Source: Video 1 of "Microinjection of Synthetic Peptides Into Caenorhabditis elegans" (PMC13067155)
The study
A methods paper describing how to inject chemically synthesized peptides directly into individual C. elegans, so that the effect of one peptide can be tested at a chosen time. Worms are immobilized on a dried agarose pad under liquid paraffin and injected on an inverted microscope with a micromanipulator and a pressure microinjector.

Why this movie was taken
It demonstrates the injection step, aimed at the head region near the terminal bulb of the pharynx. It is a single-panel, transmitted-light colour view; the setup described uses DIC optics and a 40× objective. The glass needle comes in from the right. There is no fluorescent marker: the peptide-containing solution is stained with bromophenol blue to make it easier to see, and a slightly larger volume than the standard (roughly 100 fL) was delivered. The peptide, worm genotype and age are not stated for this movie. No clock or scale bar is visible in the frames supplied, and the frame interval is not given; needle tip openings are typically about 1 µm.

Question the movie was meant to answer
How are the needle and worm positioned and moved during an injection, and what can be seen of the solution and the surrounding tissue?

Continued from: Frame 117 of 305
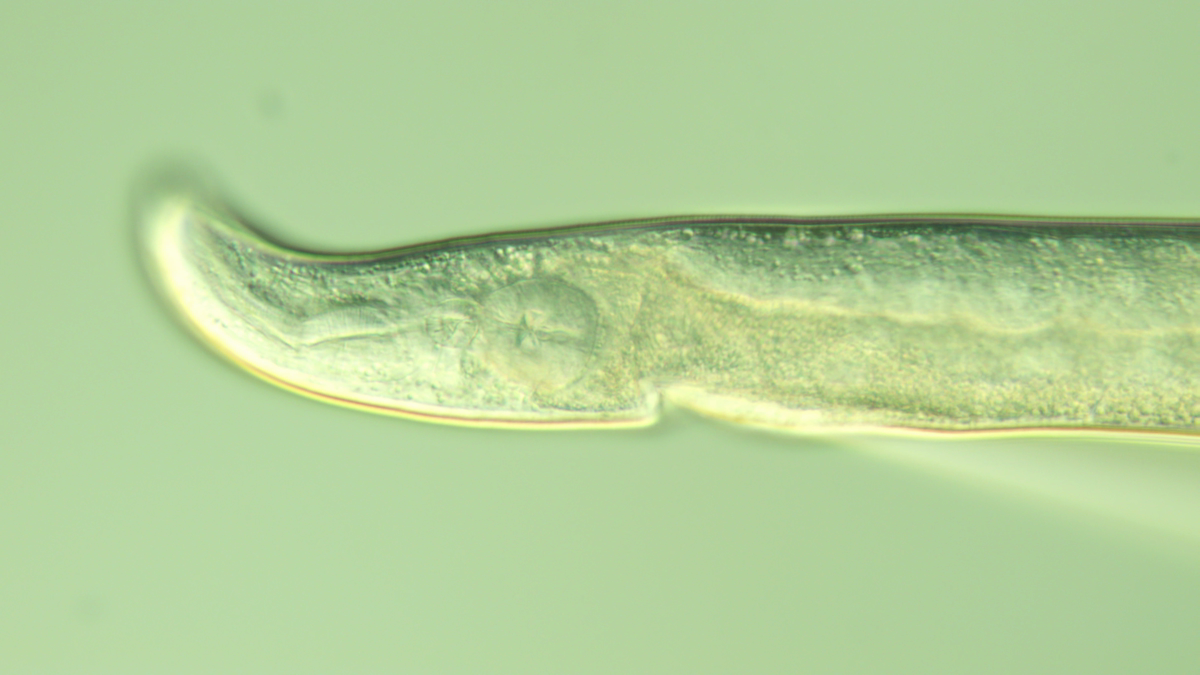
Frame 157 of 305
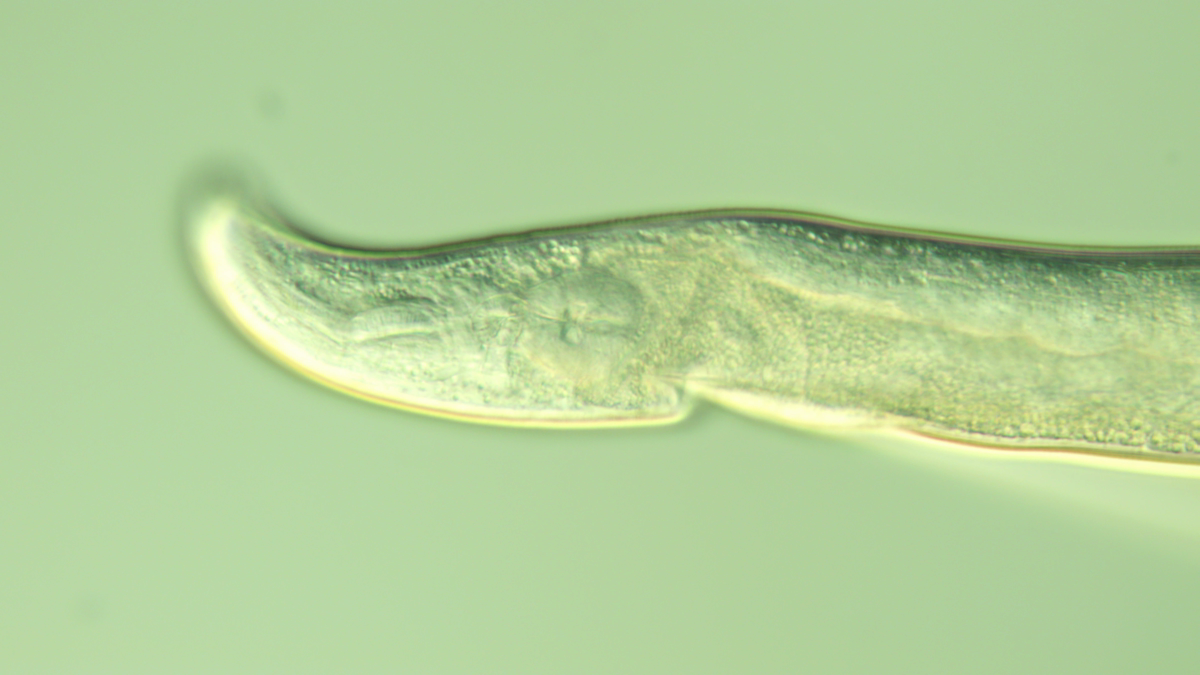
The worm is being driven tailward onto the needle and bent more sharply around the contact. The trunk sinks steadily past the needle while the far body wall rises into a hump opposite the fold. Tailward sliding is slight at first, then quickens in the second half. Head and terminal bulb travel farther than the fold, so tissue between bulb and needle is being compressed. The bulb's outline becomes less regular and the adjoining gut lumen slopes more steeply, consistent with the force passing through soft tissue and pseudocoelomic fluid, though a change of focus may contribute.

The lip of cuticle ahead of the needle has shifted tailward along the nearly stationary glass, and a faint line now runs inward from the fold. The tip may therefore have entered the body, but a deeper crease would look similar. The grinder keeps its branched figure, favouring roll or focus over a pumping cycle. No dye or leaking fluid appears, so peptide delivery remains unseen.

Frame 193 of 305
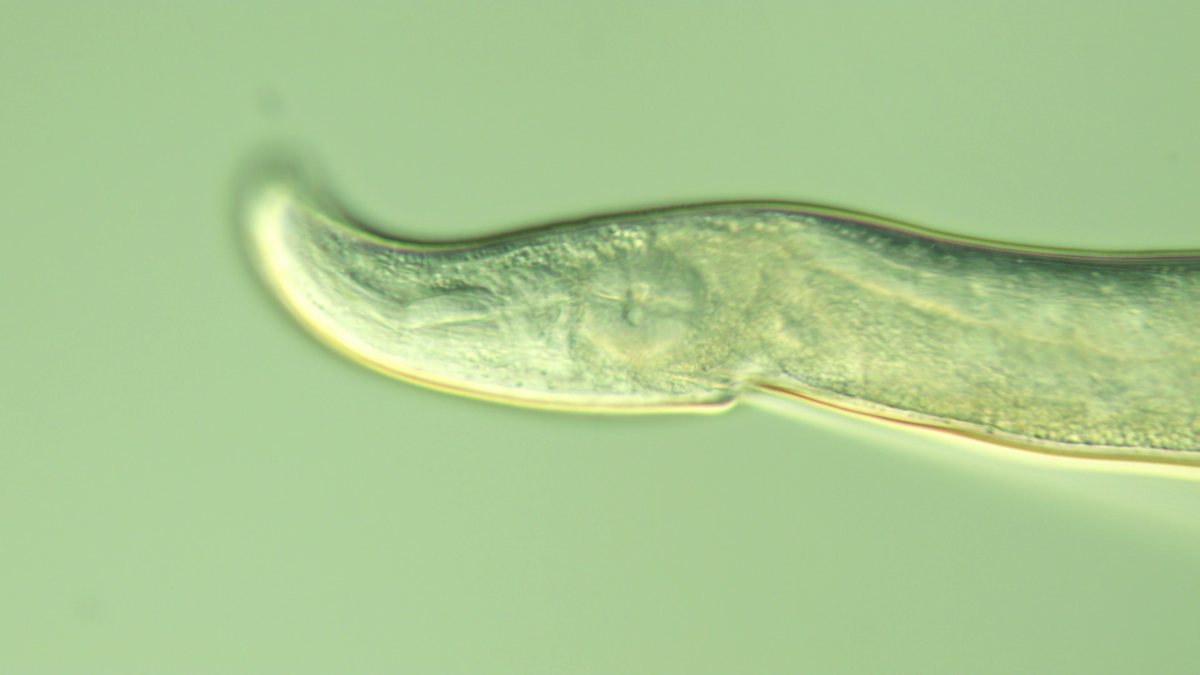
The worm is pushed still farther tailward along the needle, but its body wall folds less deeply, and the push is almost spent by the end. The head and terminal bulb slide steadily along while the body rises slightly ahead of the contact. Over the second half the hanging lip of cuticle shrinks, and the pale trough gives way to a crisp wall reaching almost to the fold.

The fold has now ridden back along the glass by nearly a bulb's width from where the needle's tip stood before contact, although the shaft has not moved. Thin lines converge inward from the fold toward that place during much of the interval. This makes it likely that the tip has pierced the collagen cuticle and lies inside the body, just beneath the wall; a tip passing above or below the worm is less likely but not excluded.

The bulb moves farther than the fold, further squeezing the tissue between them, and the far wall keeps its hump. The bulb keeps its outline and the pharyngeal lumen shows no clear opening, so the displacement looks passive rather than caused by pumping. No escape bending, leakage or spreading dye is evident, so peptide delivery has not visibly begun.

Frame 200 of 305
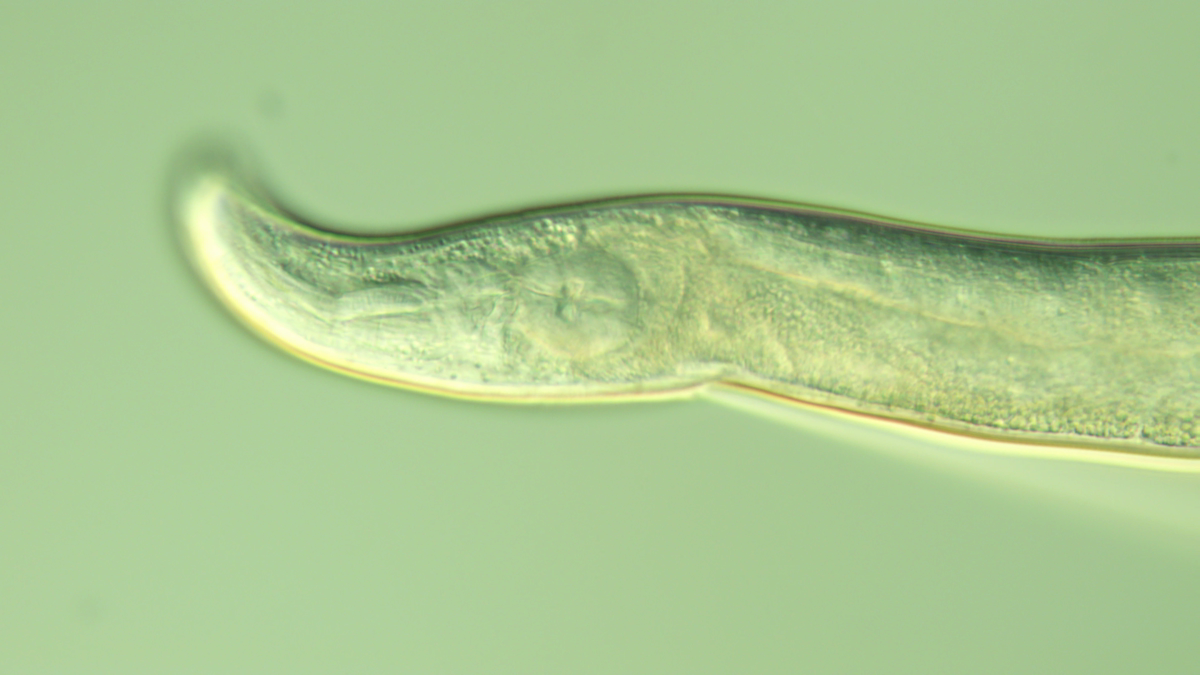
The worm is now eased headward, reversing the earlier push, and its tissue springs back as the load comes off. Both fresh views in the interval show it farther headward, so the movement is quick and probably continuous. Head and terminal bulb travel about twice as far as the fold, so the squeezed stretch between bulb and needle lengthens again. The hanging lip of cuticle shrinks to a shallow notch and the trunk rises slightly, as expected of an elastic collagen sheet around pressurised fluid. The head bend persists and the needle shaft stays put, so the reversal looks imposed by the stage rather than driven by body-wall muscle.

Backing off could unload the wall whether or not the tip is inside, so the flatter fold is not by itself evidence of puncture. The fold does, however, still lie well back along the glass from where the tip should be, so the tip is probably still inside. No outward tent of cuticle clings to the glass. The bulb regains a rounder outline, with sharper striations in the pharynx and granules in the gut by the last frame, probably because the tissue is moving less. No dye or leakage is visible, so delivery is still unseen.

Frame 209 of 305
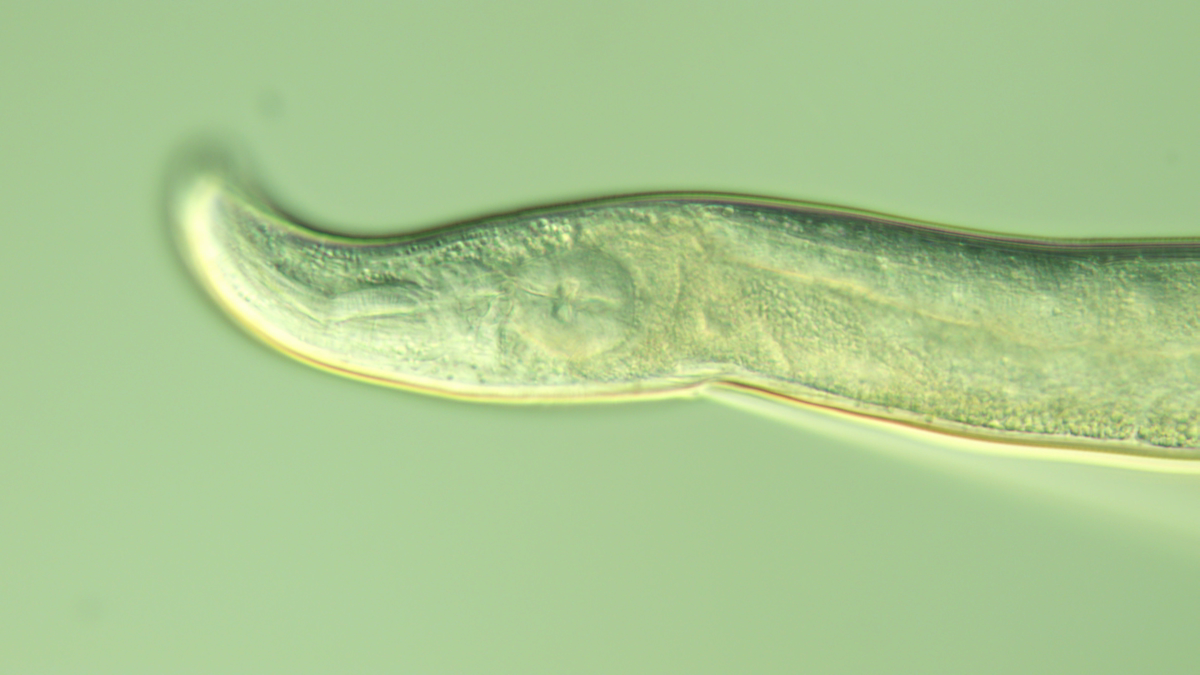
The worm makes only a slight further shift headward, far smaller than the two before it, so the easing is nearly spent. The terminal bulb moves a little away from the fold, which stays put against the glass, so the tissue squeezed between them relaxes a trace more. The head bend and far-wall hump persist, and no muscle-driven change of curve is evident. There is one fresh view in this interval, so how the worm behaves after it cannot be read.

The cuticle keeps its shallow notch at the needle instead of springing smooth, and the wall there fails to follow the rest of the body, so the glass still anchors it. A tip lodged through the collagen would do this, and it fits the likely position of the tip just beneath the wall; a tip pressing from outside is harder to reconcile with that but not excluded. The pharyngeal lumen and the branched grinder show no clear change. No dye spreads into the pocket behind the bulb and no fluid leaks out, so peptide delivery has not visibly begun.

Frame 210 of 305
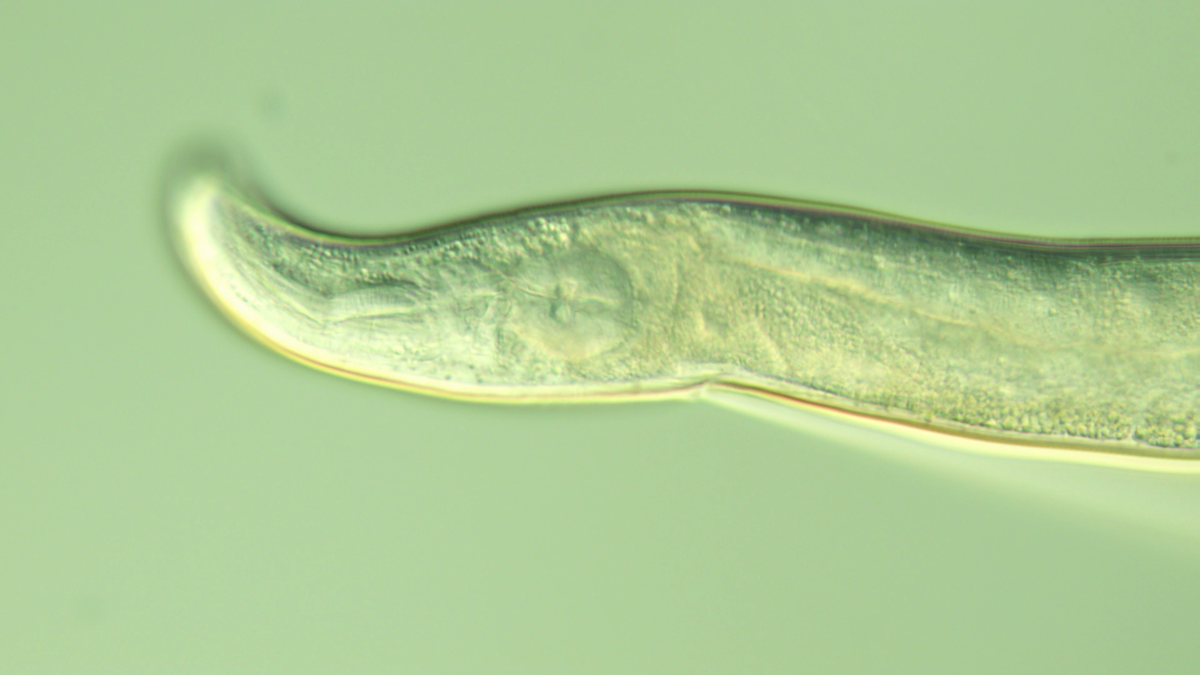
The worm stays at rest over this single-frame step. Terminal bulb, grinder, gut lumen, far-wall hump and cuticle notch all keep their relative positions, and the tiny shared shift is too small to count as a response. The forces on the body therefore look balanced for now: the notch neither deepens, as further pushing would cause, nor springs smooth, as release from the glass would allow.

A thin pale sliver lies just inside the notch, at the edge of the granular tissue, and is unchanged from the previous frame. It could be the needle tip within the body wall or shallow pseudocoelom, but bent hypodermis and muscle beneath the fold could look the same, so puncture remains unproven. No bromophenol blue spreads from it and the neighbouring tissue does not swell, so there is no visible sign of peptide delivery. One step is too short to judge pharyngeal pumping.

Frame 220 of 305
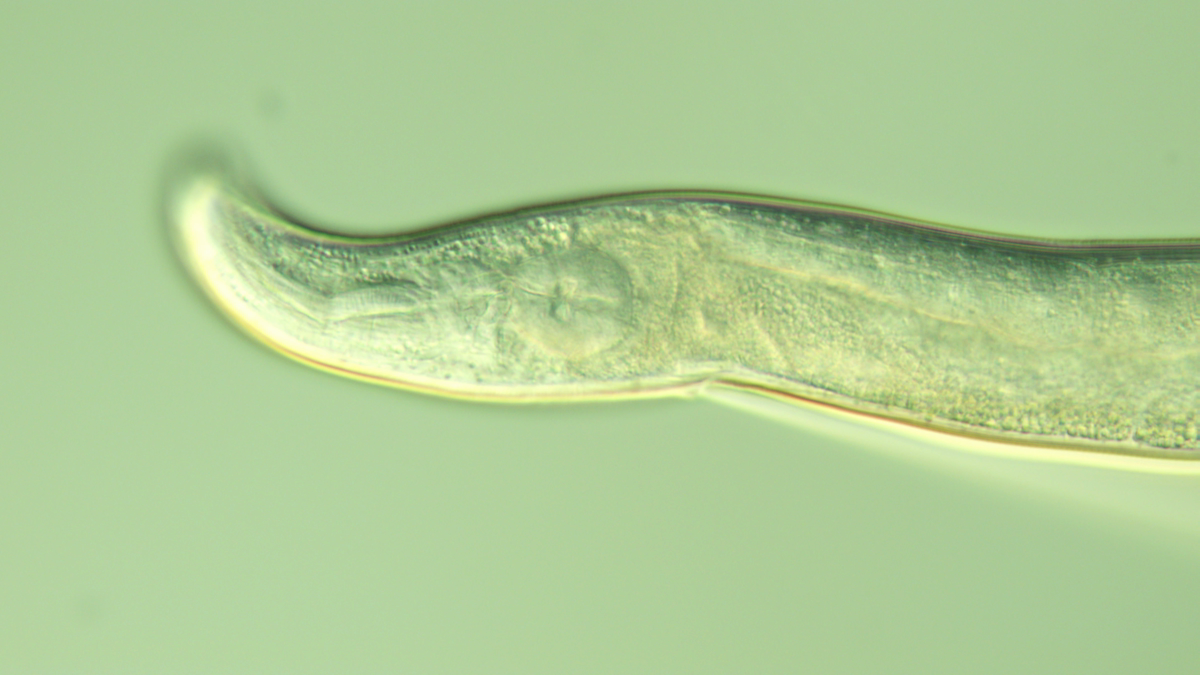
The worm remains at rest against the needle, with the load on its body wall apparently steady. The one fresh view in this interval shows head, terminal bulb and trunk in almost exactly their previous places, and the wall at the notch changed by no more than a trace. The notch neither fills out nor deepens, so the collagen cuticle and the pressurised tissue behind it show no clear creep between these two views; the repeated frames add no longer test. That fits a tip lodged through the wall.

The intestine looks undisturbed: its lumen keeps its course, and the granules near the body wall stay packed on either side of a narrow clear cleft, perhaps a boundary between neighbouring gut cells. Fluid entering under pressure might swell the pocket behind the bulb or push these cells aside, and neither is seen. No bromophenol blue is evident in the tissue and nothing leaks at the notch, so delivery of the peptide is still not visible. The branched grinder looks unchanged.

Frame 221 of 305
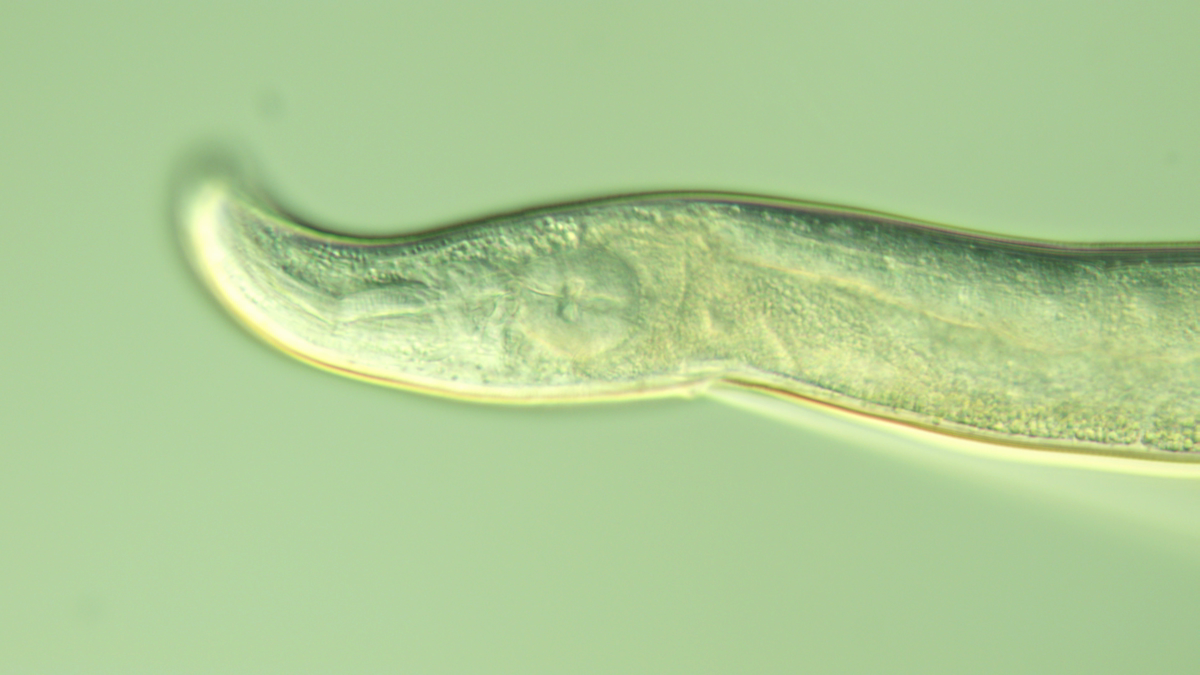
The worm's rest ends with a renewed small push tailward onto the needle, in a single step. The head, striated pharyngeal muscle and terminal bulb shift together, with the head bend and pharyngeal lumen unchanged. Passive movement by the stage therefore fits better than body-wall muscle contraction or a pump. The contact at the needle shifts less than the bulb, so the short stretch of tissue between them is slightly compressed again.

The cuticle just ahead of the glass gathers into a slightly fuller lip, the reverse of the relaxation seen during the headward easing. Soft tissue backed by pseudocoelomic fluid is probably being loaded once more. If the tip has already pierced the collagen, this push could carry it deeper, but a wall still being folded from outside would look much the same. The bulb keeps its rounded outline, and neither bromophenol blue nor local swelling appears behind it, so peptide delivery remains unseen.

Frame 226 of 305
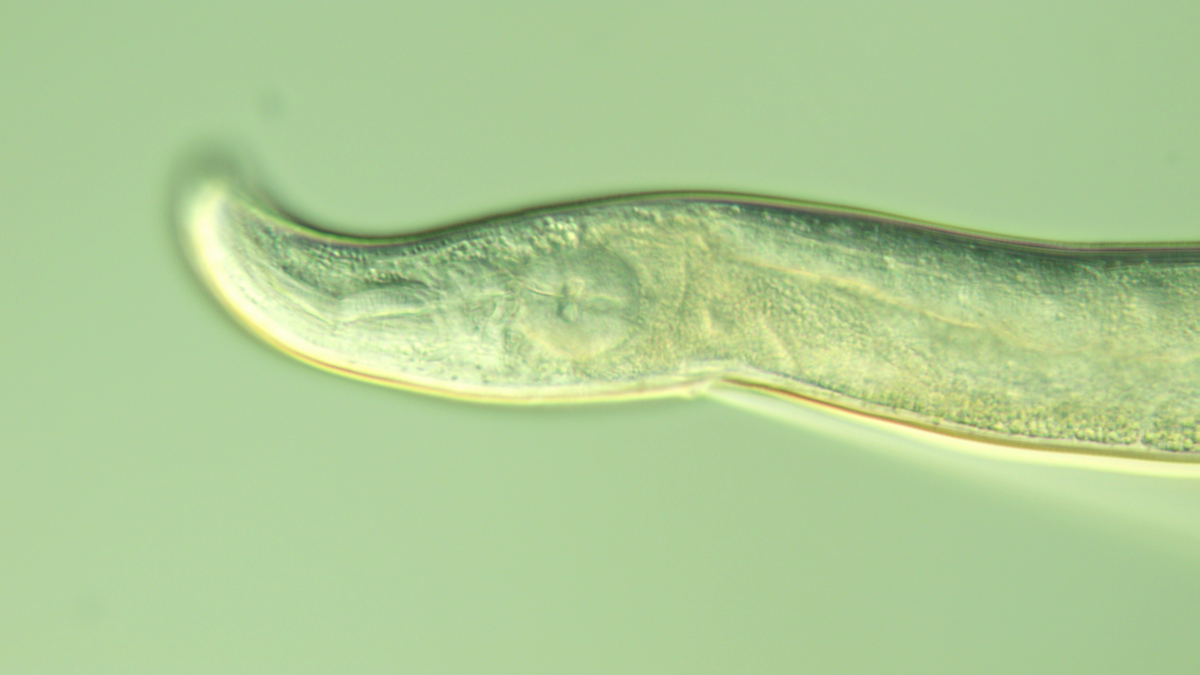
The worm cannot be shown to have rested or moved here, because this stretch repeats the view of the last note. The unchanged head bend, pharyngeal muscle, terminal bulb and cuticle lip are therefore not evidence that the small tailward push has stopped, nor that the tissue is carrying a steady load, and a pump could not have been seen.

What the view does show is the state just after that push: the cuticle lip is slightly fuller ahead of the glass, the pocket behind the bulb is not swollen or darkened by bromophenol blue, the adjacent intestinal cells are not pushed aside, and nothing leaks at the notch. Peptide delivery therefore remains unseen.

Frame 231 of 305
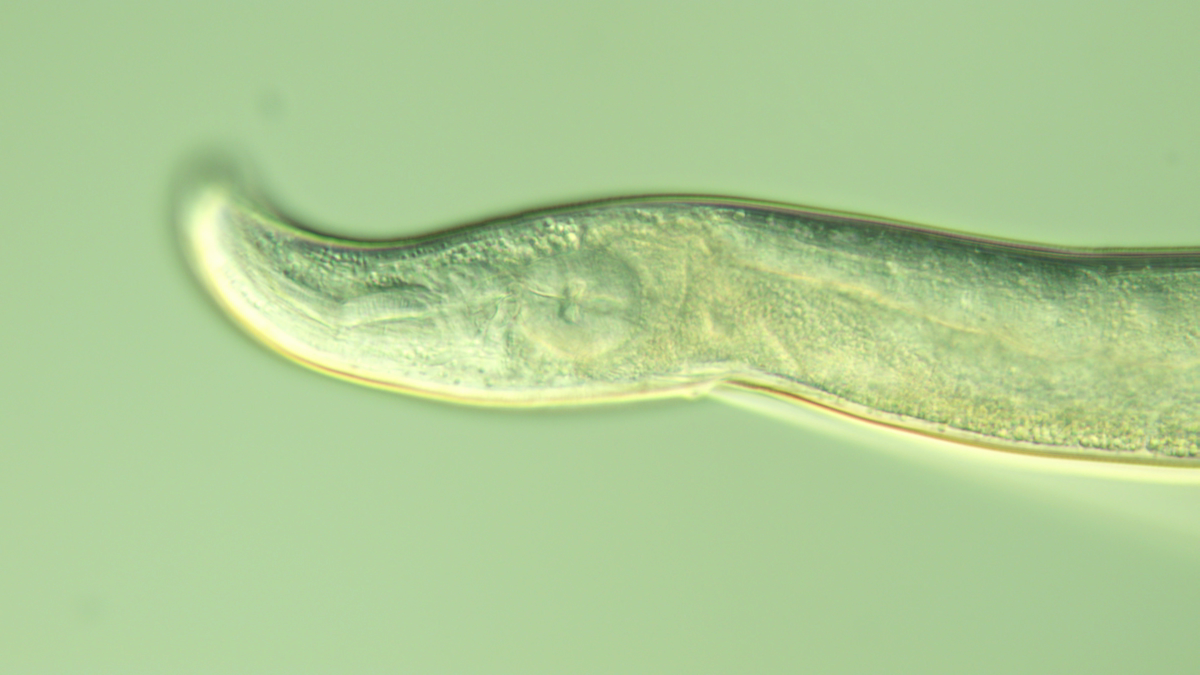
The worm is pushed a little farther tailward onto the needle and then begins to ease back headward. In the first of two fresh views, head, terminal bulb and trunk all slide tailward together, and the trunk sinks most, past the glass. In the second, head and bulb slip back most of the way while the fold at the needle stays where it is. The net result is that the bulb ends almost where it began, but the intestine and both body walls behind the contact stay lower, so the trunk is bent slightly further over the needle. A passive pivot about a pinned point fits best; a slight body-wall muscle contraction is possible, but no wave of bending follows.

The fold follows the body only partly on the push and not at all on the return, as expected if the glass holds the wall there, with its tip lodged inside. The intestinal granules travel with the wall, so the step bends the body without obviously squeezing its contents. The cuticle lip remains much as before. No bromophenol blue or swelling appears behind the bulb, so peptide delivery is still unseen.

